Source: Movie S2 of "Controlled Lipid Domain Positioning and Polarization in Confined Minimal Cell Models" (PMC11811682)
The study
The authors make giant unilamellar vesicles (GUVs, cell-free synthetic lipid membranes) from DPPC, DOPC and cholesterol, which can separate into liquid-ordered (Lo) and liquid-disordered (Ld) phases. They squeeze them into microfluidic channels and ask how confinement affects the lipid domains.

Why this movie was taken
It is a close-up of one Lo-rich GUV (DPPC/DOPC/cholesterol 45/25/30 mol %) in a straight square channel, 40 µm wide and high. The middle of the vesicle touches the walls; its two ends are free and curved. It was loaded at 50 °C, above the mixing temperature, then flow was stopped and the device cooled to room temperature. Single panel, greyscale fluorescence of Rhodamine-DHPE, which accumulates in the Ld phase (brighter means more Ld). One image every 20 s for 1 h; printed clock in min:s. Scale bar 20 µm.

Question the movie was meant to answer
How does the distribution of the Ld phase over the confined vesicle change with time, if at all?

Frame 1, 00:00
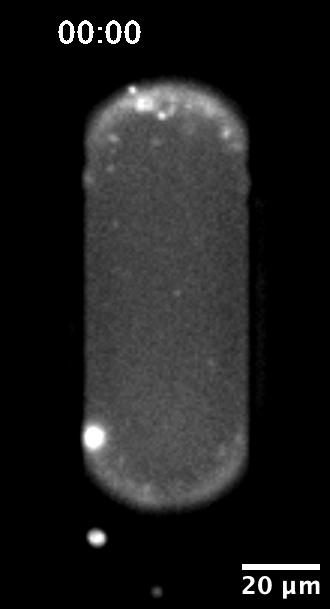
This giant vesicle is a single closed bilayer with no proteins or cytoskeleton, so any pattern must come from lipid packing, membrane mechanics and shape. Saturated DPPC packs with cholesterol into the stiffer Lo phase, while unsaturated DOPC forms the softer, more fluid Ld phase that takes up Rhodamine-DHPE. Above the mixing temperature the lipids form one fluid. On cooling they demix, and line tension at phase boundaries normally drives small domains to merge. Here the channel adds a geometric bias: it holds the middle of the roughly 110 µm long vesicle against the walls and leaves two free, curved caps. The experiment asks whether Ld lipid stays spread over the membrane or sorts between these regions.

At the start, the wall-contacting membrane shows no resolved domains: its dye signal is nearly even and grainy, with a few faint spots. It is therefore either still mixed or split into domains too small to resolve. Both caps are brighter, one of them with several small bright spots. This may be early Ld enrichment, but steeply curved membrane seen edge-on also adds signal. The very bright body at the wall near the other cap is probably an attached small vesicle or lipid aggregate, like the free ones outside.

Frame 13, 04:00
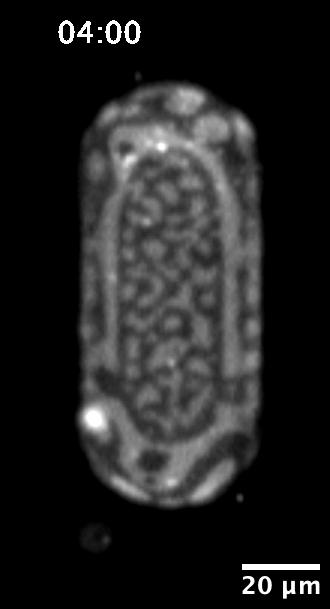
The bilayer has now cooled through its mixing temperature and demixed into Ld and Lo phases. The wall-contacting membrane was still uniform, in good focus, at 03:40. By 04:00 it is a maze of Ld and Lo patches a few micrometres wide, so resolvable domains appeared over the whole patch within 20 s. Such an interconnected texture suggests that much of the membrane demixed at once, as in spinodal decomposition, and has had little time to coarsen.

The phases are already arranged by region. A nearly continuous Ld band frames the flat patch, along what are probably the channel's corners, where the membrane bends away from the glass. The caps carry larger Ld and Lo domains. Softer Ld lipid bends at lower energy cost, which could favour it there; on cube-shaped supported vesicles, sparse Ld domains likewise line the edges (PMC7474073). Drag from the wall probably slows merging in the flat patch.

The early bright cap spots were probably attached vesicles or aggregates, not Ld domains: similar spots remain, brighter than the Ld phase.

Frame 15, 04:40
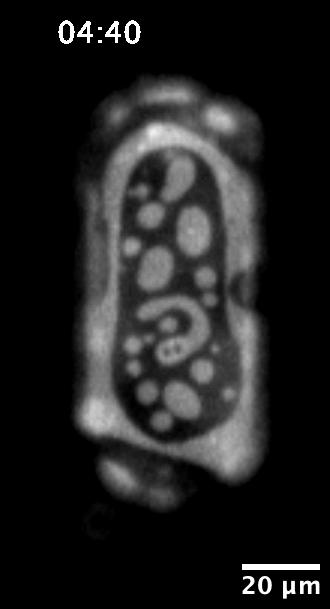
The flat patch has passed from an interconnected maze to separate Ld islands in a continuous Lo background, a change already complete at 04:20, and line tension is now coarsening them. Between 04:20 and 04:40, neighbouring Ld islands merge in pairs and relax into larger ovals, and a bent Ld domain near the lower end rounds up, shortening its costly boundary. Lo forming the continuous phase fits this Lo-rich mixture.

A hook-shaped Ld domain, still enclosing two tiny Lo islands, has only thickened and smoothed over 20 s. A free membrane domain this size would normally round up within seconds. Drag from the nearby wall could slow it, but line tension is also expected to be weak just below the mixing temperature, so this frame alone cannot tell the two apart.

The Ld band has closed its gaps, now encircling the flat Lo-rich patch with a smooth edge. It has probably absorbed Ld domains from beside it, along the corners and cap margins. Its apparent broadening is less certain, because the focus has shifted and blurred the caps.

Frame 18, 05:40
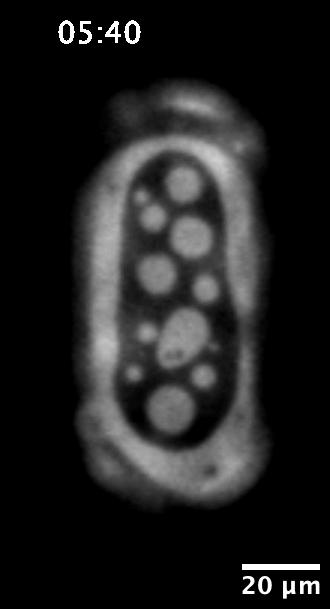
Line tension keeps coarsening the flat patch, by merging and rounding, and some Ld lipid now probably drains into the surrounding band. The Ld hook retracts, fills its bay and becomes an oval within a minute, leaving the small Ld island it had curled around outside. This slow relaxation fits wall drag better than free membrane. Its two tiny Lo islands remain trapped, since they can leave only by reaching its edge.

Near the lower end, a large Ld island fuses with two neighbours in turn, then relaxes into a circle. At least two small Ld islands next to the band vanish without an obvious partner in the patch, most likely absorbed by the band. Each such fusion removes boundary and moves Ld lipid out of the flat patch, though large islands remain.

Ld now appears to extend further over the lower cap, where it forms the continuous phase around a small Lo island, the reverse of the patch. Focus changes make the cap's overall gain uncertain.

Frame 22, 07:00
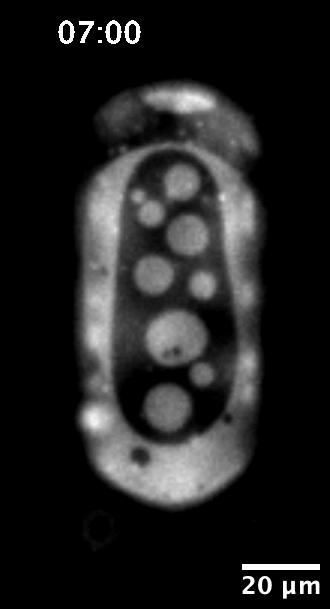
Line tension keeps coarsening the flat patch, but more slowly as the remaining Ld islands become fewer and farther apart. The oval fuses with its small Ld neighbour between 06:00 and 06:20 and is nearly circular by 07:00, again a slow relaxation that fits wall drag. It still traps its two Lo inclusions. The small Ld island near the lower edge shrinks slightly and is gone by 06:20, probably absorbed by the band. Most other islands barely move, and two almost touch without visibly fusing. The Ld band itself thins where it passes beneath the upper cap.

The lower cap is more mobile. Its Lo island travels about 17 µm across it between 05:40 and 06:20, then nearly stops. That burst is too fast for diffusion, so membrane flow or rotation probably carried it, provided it is the same island, since it looks larger at 06:00. The Lo area at this cap's margin also disappears, strengthening the case for Ld gain there, although that Lo may have moved out of view rather than joined the Lo-rich walls. The upper cap still holds a large Lo-rich area, so sorting remains incomplete.

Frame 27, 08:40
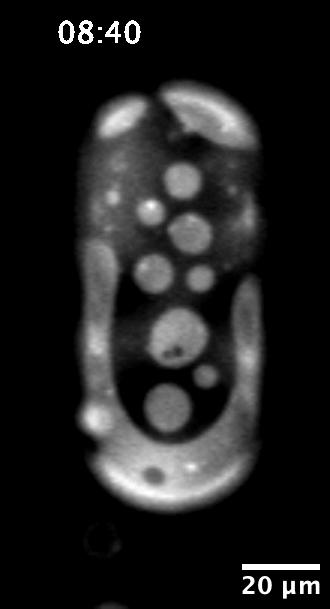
Line tension, the cost of Ld/Lo boundary, now reorganizes the whole vesicle. The Ld band beneath the upper cap thins to a thread by 07:40 and is no longer resolved at its apex at 08:00; by 08:20 it is clearly broken. The Lo phase of the flat patch then joins that of the upper cap. The two freed Ld arms recoil along the channel sides with rounded tips, withdrawing over 20 µm between 08:00 and 08:40 and shortening their boundaries. The Ld lipid is probably drawn toward the Ld-rich lower cap, though some could flow out of view. Softness at the corners thus did not pin the band: the encircling frame was transient.

The Ld islands in the patch barely move during this recoil, consistent with wall drag acting locally. One small Ld island drifts to the band and appears to join it by 08:00, supporting drainage into the band. The large island rounds further, still trapping its Lo inclusions.

In the upper cap, Ld rearranges into two smooth-edged domains separated by Lo, so both caps now carry substantial Ld.

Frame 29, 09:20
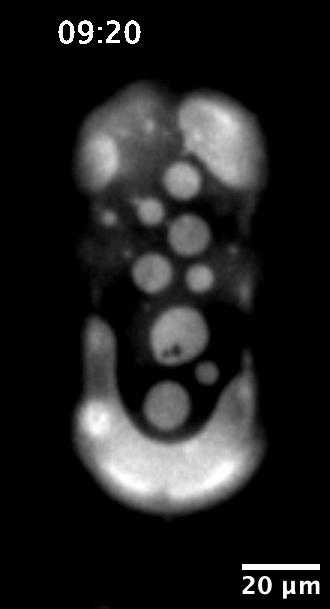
Line tension keeps pulling the two freed Ld arms along the channel sides toward the lower cap. Each withdraws roughly another 20 µm in 40 s, leaving mainly Lo membrane along the sides. Most Ld lipid probably flows through the arms into the cap. Their tips, though, now taper into thin tails, and faint Ld streaks stay behind on the sides, so the arms probably shed a little Ld there. That cap's inner boundary hardly advances, suggesting that some Ld passes over its tip. Its Lo island moves toward the tip, looks foreshortened at 09:00 and is gone from view by 09:20, probably carried over the edge.

In the upper cap, both Ld domains move from near the tip toward the sides, the larger turning more face-on. This motion in the same direction favours membrane flow or rotation, with a return path out of view. The Ld islands in the flat patch barely move, again consistent with local wall drag. The uppermost island nearly meets the large cap domain, but a Lo gap still separates them. Lower-cap brightening alone cannot show Ld gain, because focus also shifts.

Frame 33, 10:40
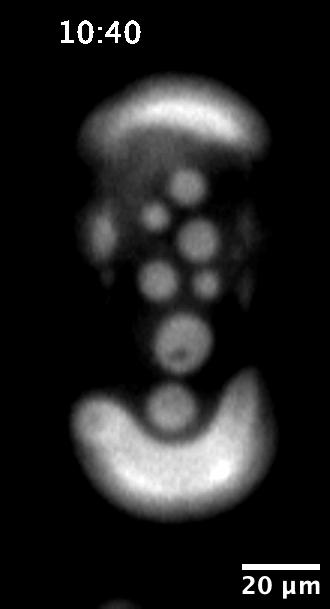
Line tension and membrane flow have sorted Ld lipid into a cap at each end, joined by a mainly Lo middle. The upper cap's large Ld domain turns steadily more edge-on through 10:20. By 10:40 it is a continuous Ld crescent across the whole tip. It either swung over the tip or fused with Ld on the far face, hinted at by a haze beside it. The small Ld domain moves the opposite way, down the channel side, and remains separate.

The lower cap pulls in its remaining long arm by 10:00, leaving a blunt horn. The arm's thin tail breaks off as a small streak that is gone by 10:20, while faint Ld streaks persist on the opposite side. The small Ld island near the other horn vanishes by 09:40, probably absorbed by that thickening horn.

Seven Ld islands stay in the patch, nearly still, as wall drag predicts. The lowest nestles in the cap's bay, behind a persistent Lo gap. The two trapped Lo inclusions now look like one, but blur prevents certainty about fusion.

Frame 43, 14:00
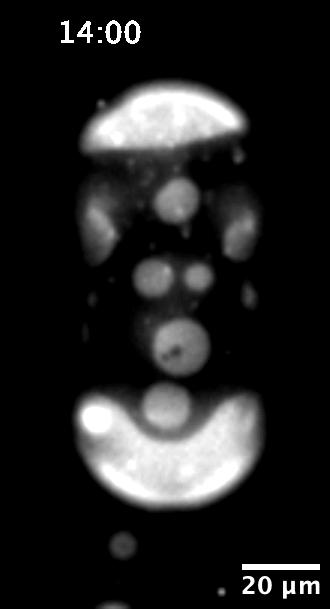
Line tension continues to coarsen the Ld islands, but slowly, as islands fuse only when they drift into contact. The two uppermost islands draw close and, in sharp focus at 13:40, are still two discs touching at a point. At 14:00 they are one nearly round island lying between their former positions, with an area (about 95 µm²) close to their combined 110 µm², so once they join they relax within about 20 s. The island beneath them drifts several micrometres toward the channel side, reaching its edge at 13:40; by 14:00 it is gone from the patch and a larger Ld domain sits on that side, so it probably fused with side Ld or slid onto the side membrane. Seven islands are now five.

In the upper cap, the Ld crescent's concave edge straightens by 11:20, roughly the shortest boundary across the vesicle. The lower cap's long horn retracts, yet its bay persists around the lowest island, separated by Lo. Drag or curvature at the wall contact's edge may hold it there.

Sharper focus resolves at least two Lo inclusions in the large island, so their suspected fusion was blur.

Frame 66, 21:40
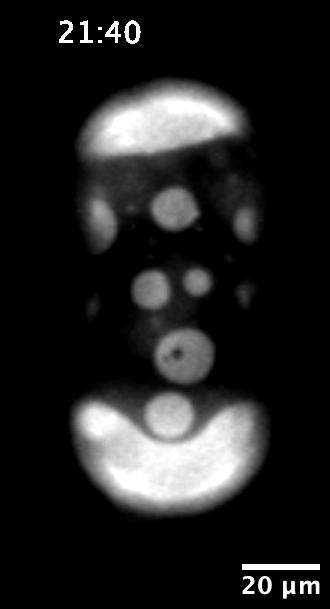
The vesicle has entered a slow, nearly arrested stage: line tension has rounded its domains, and coarsening stalls because they rarely meet. The recently merged uppermost Ld island relaxes from oval to circular by 15:20. All five islands then survive to 21:40, drifting only about 1-3 µm and keeping nearly the same size. That argues against rapid exchange of lipid between islands through the Lo phase (Ostwald ripening), leaving contact and fusion as the main coarsening route. Inside the large island, the Lo inclusions now look like one round spot with fainter specks, so some may have fused.

Both Ld caps persist, and the side domains lose their hooked outlines to become compact ovals. The lowest island still sits in the lower cap's bay behind a thin Lo gap. Slow drag alone should have let this bay flatten or close. Either a barrier keeps island and cap apart, perhaps slight bulging of the Ld membrane, or the end of the flat wall contact sets the cap's edge there; these frames do not decide.

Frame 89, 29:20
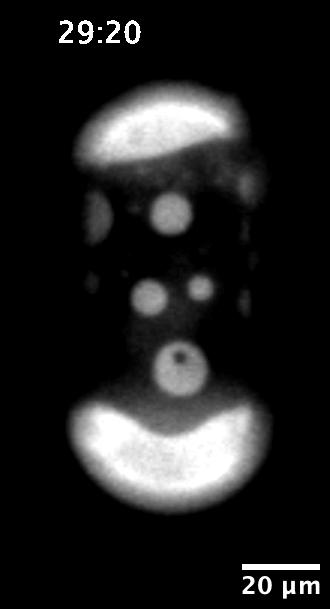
The vesicle undergoes a sudden mechanical change, and the lower cap then absorbs the Ld island in its bay. Between 23:20 and 24:00 the vesicle shortens by about 2 µm and all the flat-patch islands shrink together by 11-20%. They brighten as they shrink, so little Ld lipid seems to leave them; they more likely bulge as membrane tension drops, perhaps after a brief leak through the bilayer. Focus may contribute. In the same 40 s the large island's Lo inclusions become one spot, and the bay becomes shallower as its Lo gap thins.

The gap still holds at 26:20. By 26:40 the island has fused, leaving a hump that line tension levels by 27:00. Ld lipid thus moves from the contact zone's edge into the cap, after minutes of near-contact that fit a barrier to fusion.

By 28:00 the cap boundary is concave again without the island. The end of the flat wall contact, or the curved cap's geometry, therefore probably sets this edge.

The four remaining islands stay separate and keep their new size, unlike ripening. One side domain stretches and slides about 9 µm toward the upper cap, leaving a thin streak.

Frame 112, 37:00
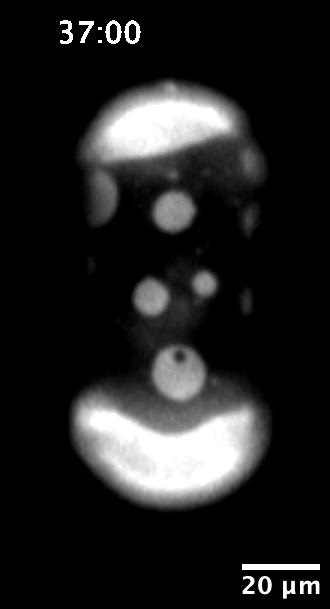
The vesicle stays in its slow stage: Ld lipid remains gathered in two end caps, and line tension can do little while the remaining domains rarely touch. All four islands in the flat patch survive, shifting by about 1 µm. They keep essentially the same size, so their earlier shrinkage was a single step and not a continuing loss of Ld lipid. The smallest island bulges at 33:20, is oval at 34:20 and round again by 35:40, without net growth. It may have taken up a tiny Ld fragment, or a small vesicle may have passed over it.

The side membrane is more mobile. Three side Ld domains nearest the upper cap slide about 4-6 µm toward it, suggesting slow membrane flow there and weaker wall drag than in the flat patch. The largest now almost reaches the cap, but no fusion is visible.

The lower cap's edge stays concave with no island in its bay, supporting geometry, rather than repulsion, as the cause. The Lo inclusion also persists, still trapped.

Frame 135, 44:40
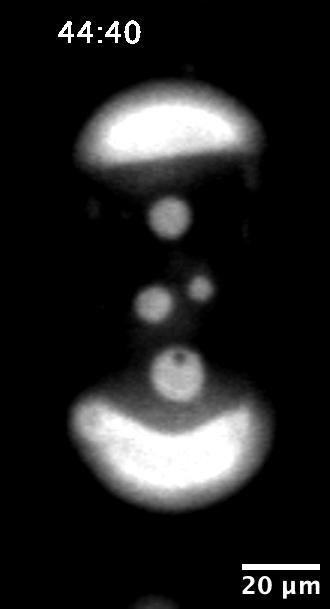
The upper cap takes in side Ld lipid, another step in sorting Ld toward the ends. The largest side domain, almost touching the cap at 38:20, meets its corner by 39:00; at 39:20 it is gone and the cap's Ld phase reaches down that side, so the two have almost certainly fused. On the opposite side, the nearest Ld domain stretches into a streak joined to the cap's corner and is gone by about 40:00, probably absorbed too. Line tension then relaxes the lopsided boundary over about five minutes, leaving it nearly straight across the vesicle.

A smaller side domain slides about 15 µm toward this cap. About 10 µm of that comes in the 80 s during and just after the fusion on its side, so membrane flow into the gap left by the absorbed domain probably drew it along. The side domains' faintness at 44:40 may be partly focus.

Wall drag still holds all four flat-patch islands within about 2 µm, with little size change and the Lo inclusion still trapped. A small dark spot, probably Lo, drifts through the lower Ld cap from 39:40 to 42:00, then disappears from view.

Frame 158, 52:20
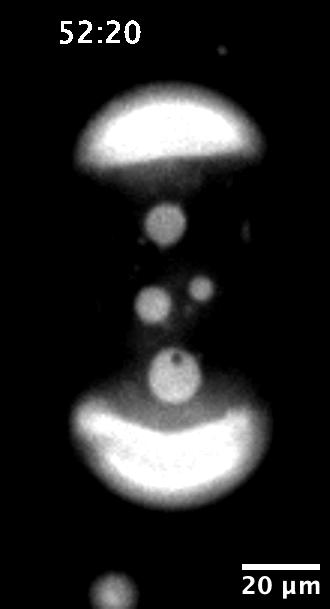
The upper cap keeps collecting Ld lipid from the side membrane. One faint side domain slides about 7-8 µm toward it, then lingers beside the cap's corner from about 47:20 to 50:40. By 51:00 it is gone and the cap's boundary dips on that side, so the two have probably fused. The pause recalls the slow fusion in the lower cap's bay and fits a modest barrier to fusion. By 52:20 line tension has partly flattened the dip. A fainter streak at the opposite corner also disappears by about 48:40; it was probably absorbed too, though focus makes this uncertain.

The remaining side domain hardly moves, so flow along the sides is uneven or is slowing. The four flat-patch islands shift by no more than about 2 µm and keep their sizes, and the Lo inclusion stays trapped. The uppermost island even moves slightly away from the cap. Ld delivery therefore still runs along the sides, while the flat patch remains kinetically trapped.

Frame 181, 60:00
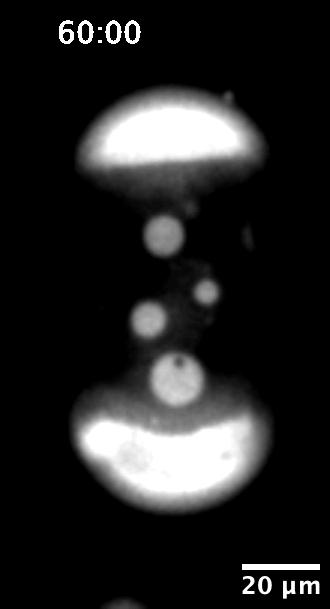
The vesicle ends the hour in a long-lived, incompletely sorted state: an Ld cap at each end, mainly Lo membrane between, and a few Ld islands trapped at the wall. Line tension finishes levelling the upper cap's boundary, now nearly straight by 57:20. No further domain joins this cap, and the last side domain barely moves, so delivery along the sides has stalled.

All four islands keep their sizes. Two drift about 2-3 µm away from the upper cap, so they are not being steadily drawn into it. The Lo inclusion remains trapped.

In the lower cap, one horn rounds into a blunt lobe and the bay becomes somewhat shallower, so its edge is not completely fixed. A faint dim patch appears beside the lobe. The Lo dye is strong at this flank of the same vesicle in the study's two-channel movie, so a Lo patch or a small Lo-rich vesicle resting there is possible, but signal saturation prevents certainty.

Line tension alone would favour a single Ld domain. Two caps persist probably because softer Ld lowers bending cost at curved ends, though slow transport may contribute.

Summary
This vesicle is a protein-free bilayer, so its pattern comes from lipid packing, line tension, bending and contact with the channel. The wall-contacting membrane was uniform until 03:40. By 04:00 cooling had demixed it into a fine Ld/Lo maze, which broke into Ld islands in a continuous Lo phase by 04:20. An Ld band then framed the flat patch, probably along the channel corners, while line tension merged and rounded the islands. The band thinned beneath the upper cap, broke at about 08:00, and its arms retracted along the sides toward the lower cap. By 10:40 Ld lipid formed a cap at each end. Coarsening then slowed, because wall-held islands rarely met. At 23:20-24:00 the vesicle suddenly shortened by about 2 µm and its islands shrank and brightened together. The lower cap absorbed one island between 26:20 and 26:40, and the upper cap took in side domains, most visibly at 39:00-39:20. At 60:00 two Ld caps, a mainly Lo middle and four trapped islands remained. Softer Ld lipid probably favours the curved ends because it bends at lower cost, as on shaped supported vesicles (PMC7474073).

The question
Yes, the distribution changes strongly. Ld lipid goes from no resolved pattern (to 03:40), through islands and an encircling band (07:00), to two end caps (10:40) that persist to 60:00, leaving the wall-contacting middle mainly Lo. Sorting is incomplete: four Ld islands remain there. The movie answers clearly for the visible membrane of this vesicle. It answers only partly for the whole vesicle, because the far face is mostly unseen, and focus shifts and saturation make cap brightness a poor measure of Ld amount. The two-channel companion movie shows the Lo dye concentrated along this vesicle's side walls, and a second confined Lo-rich vesicle that also ends with Ld at both ends and an emptied flat patch. A smaller unconfined vesicle there gathers its Ld mostly on one side. These few vesicles, differing in size, still cannot separate curvature from flow or slow transport as the cause.

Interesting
1. The flat-patch Ld islands barely moved while neighbouring arms withdrew about 40 µm in 80 s. A thin water film or adhesion at the wall may create local drag. I am fairly confident of the mobility difference, less so of the cause. Tracking islands by size in channels with different wall coatings would test it.

2. Between 23:20 and 24:00 all flat-patch islands lost 11-20% of their footprint while brightening, and the vesicle shortened; before and after, island sizes stayed constant for many minutes unless islands fused. A Lo inclusion also stayed trapped to 60:00. Exchange through the surrounding phase therefore seems slow, and the step looks mechanical: perhaps a brief leak lowered membrane tension and let the Ld islands bulge. I am fairly confident of the step, not of its cause. Confocal side views and a dye trapped inside the vesicle would test it.

3. Two caps persist although line tension alone favours one domain. This could be a curvature-stabilized state or a trapped one; I lean toward the first, with low confidence. Reheating and recooling the same vesicle, following it for longer, then releasing it into a wide chamber would help: if the caps merge only after release, confinement was holding them apart.

